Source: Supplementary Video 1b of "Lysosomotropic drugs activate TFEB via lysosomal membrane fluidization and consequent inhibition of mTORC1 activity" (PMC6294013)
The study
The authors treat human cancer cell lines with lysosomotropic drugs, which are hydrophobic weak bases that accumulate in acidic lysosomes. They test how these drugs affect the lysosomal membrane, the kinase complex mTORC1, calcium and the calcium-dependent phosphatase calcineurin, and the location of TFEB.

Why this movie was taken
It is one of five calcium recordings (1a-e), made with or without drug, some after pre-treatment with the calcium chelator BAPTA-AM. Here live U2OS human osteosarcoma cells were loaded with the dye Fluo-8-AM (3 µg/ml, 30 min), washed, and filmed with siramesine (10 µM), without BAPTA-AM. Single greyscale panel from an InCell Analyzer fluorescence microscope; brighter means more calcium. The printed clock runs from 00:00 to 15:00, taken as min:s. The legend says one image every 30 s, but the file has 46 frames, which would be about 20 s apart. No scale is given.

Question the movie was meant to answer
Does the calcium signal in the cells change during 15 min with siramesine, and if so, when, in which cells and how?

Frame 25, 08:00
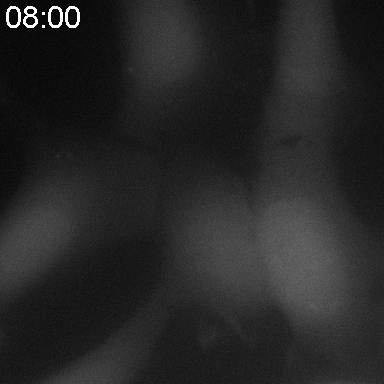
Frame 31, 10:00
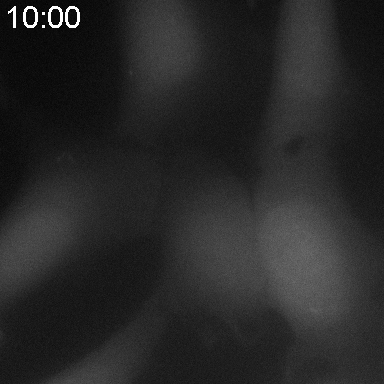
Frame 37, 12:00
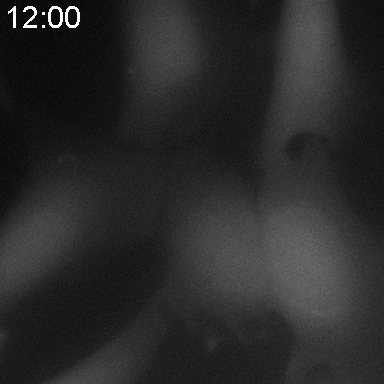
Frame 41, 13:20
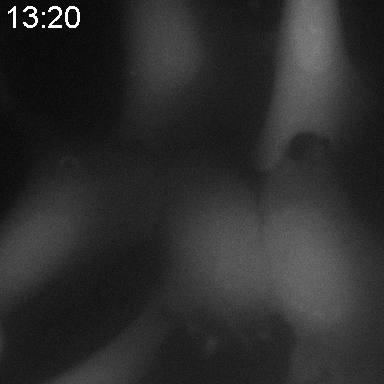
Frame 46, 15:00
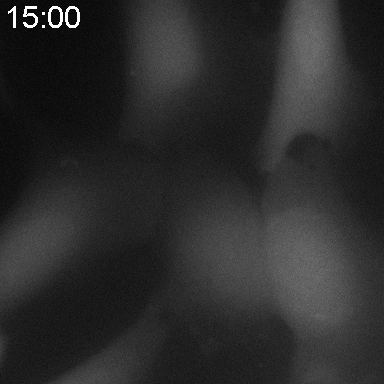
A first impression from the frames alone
One cell makes a late, stepwise, partly reversible calcium rise after more than ten minutes in siramesine. The cell creeps up slowly, steps up at 11:20 and 12:00, and jumps at 13:20 to more than twice its start. It drops by 14:00 and is high again at 15:00, with little outline change during the jump. A slow climb that ends in repeated fast events suggests a threshold, for example a lysosomal or ER leak that finally triggers calcium-induced release or entry. The delay may be the time the drug needs to accumulate. This is one cell and the source is not visible. The earlier notes report no comparable jump in the untreated and BAPTA recordings.

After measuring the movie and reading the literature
One drugged cell shows late calcium pulses
One of seven measured cancer cells filmed with the drug siramesine showed a calcium signal that climbed after about nine minutes and then jumped, fell and jumped again, but untreated cells also flicker weakly, so one cell cannot show that the drug or a hidden threshold caused it.

Whether siramesine caused this event cannot be tested here: there is one field per condition, no replicate, no calcium-free or store-emptied condition, and frames are 20 s apart. What is seen is one cell of seven.

That cell's signal is real and large. It is nearly flat for eight minutes, climbs faster from about 9:20, makes small steps at 11:20 and 12:00, jumps at 13:20, falls at 14:00 and jumps again at 14:40. It reaches 2.4 times its start after background subtraction, falls to 1.9, and returns to 2.25. The three largest steps are 16 to 23 times frame noise. Pixel brightness scales together over the body and foot; cell width and centre do not step. The compact cell below stays steady, excluding the lamp. A true calcium pulse is the best reading. The slower climb is less secure because shape and focus change during it.

The comparison is less favourable than a first look suggests. One-frame rises of at least 7% occur in 5 of 7 siramesine, 3 of 6 chloroquine and 2 of 5 untreated boxes, and 0 of 11 with BAPTA. So fast flickers look calcium-dependent but also occur without drug. The untreated field adds a local 16% spike. Only size sets this cell apart: a rise of 15% or more is 1 of 7 here and 0 of 5 untreated, a split expected by chance with probability about 0.58. A chloroquine cell (1 of 6) accelerates late and roughly doubles, but never falls back. Most of the 19 large block events I counted, 14, come from this one cell.

The threshold idea, the drug-accumulation delay and the calcium source therefore stay untested. Spontaneous activity is nearly as likely as drug action.

The source text already reports 'rapid transient pulse increases' in these videos and assigns them to lysosomes. Figs 3, 4, 5 and 8 and the supplement legends show no calcium trace, latency or cell fraction. The nearest independent work, PMC7860125, shows lagged, cell-variable, often oscillating calcium rises with other lysosome-damaging agents, accompanied by ER depletion. PMC6382017 shows that weak bases can release ER calcium through pH, so a lysosomal source should not be assumed. What remains new is a timed description of one pulsing cell, and little beyond that.

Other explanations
1) Spontaneous calcium activity unrelated to drug (about 40%). For: untreated boxes show fast steps in 2 of 5 and a local +16.3%/-11.8% one-frame spike at f21-22, which the 48-px block count misses by design. Against: none reaches 27% cell-wide in 5 boxes. 
2) Light stress or dye phototoxicity (about 10%). For: late rise under repeated exposure. Against: equal frame number in the controls, 0 of 5 untreated with a doubling; exposure settings unknown. 
3) Shape, thickness or focus (about 3-5% for the jump; perhaps 30% as a contributor to the slow climb). For: foot gap opens, centroid drifts about 3 px, normalised edge slope falls 0.044 to 0.035 over the movie. Against: no width or centroid step at f41, f43, f45. 
4) Lamp, display or splice artefact (under 2%): neighbours do not step together. 
5) Glow from the neighbour (under 2%): signal is highest in this cell, with a sharp foot edge. 
6) pH change or dye leaving organelles: possible for the ramp, unlikely for reversal in 20 s; not testable here.

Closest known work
PMC6294013 (source, opened): same movie, same pulses reported; leaves out timing, cell count and climb. 
PMC7860125 (nearest independent paper, opened at passages): GPN and LLOMe evoke large transient cytosolic calcium rises 'after a noticeable lag', cells differ and oscillations are often seen, with stepwise ER depletion. Same: lag, variability, repeated spikes. Different: agents, cells, sensor; lag not compared in minutes. 
PMC6382017 (opened at passages; abstract): GPN and weak bases raise calcium from the ER through cytosolic pH; different drug. 
PMC7972315 (opened at one passage; abstract): GPN gives slower calcium signals from acidic stores; different drug. 
PMC9989825 (opened at passages): antihistamines raise calcium in HeLa by 5 min, sampled every 5 min; P2RX4 role from its abstract; the passages opened did not report siramesine calcium. 
Left as new: only the description of one siramesine-treated cell with a roughly 9-min quiet phase, accelerating climb, and two pulses.

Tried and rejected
Rejected: lamp flicker, saturation, repeated frames; neighbour glow and field drift; width or centroid step. BAPTA movies jump by 20-35 px between frames 1 and 2, so counts start after frame 6. 
Narrowed: my count of 19 siramesine blocks against 1 untreated is pseudo-replicated; 14 of 19 belong to this cell's area, leaving 5 elsewhere; chloroquine 6 of 7 in one cell, leaving 1. Background rises in untreated 1a (18.8 to 31.6), so raw brightening there overstates: the 'low' box is only 1.04x and 'top' 0.95x after subtraction, but 'right' stays 1.35x. The first draft's 'untreated steps 6-7%' becomes up to 8.5% with the same subtraction. Boxes touching the image edge and cells that move are less reliable. Search for direct single-cell siramesine calcium data gave no match.

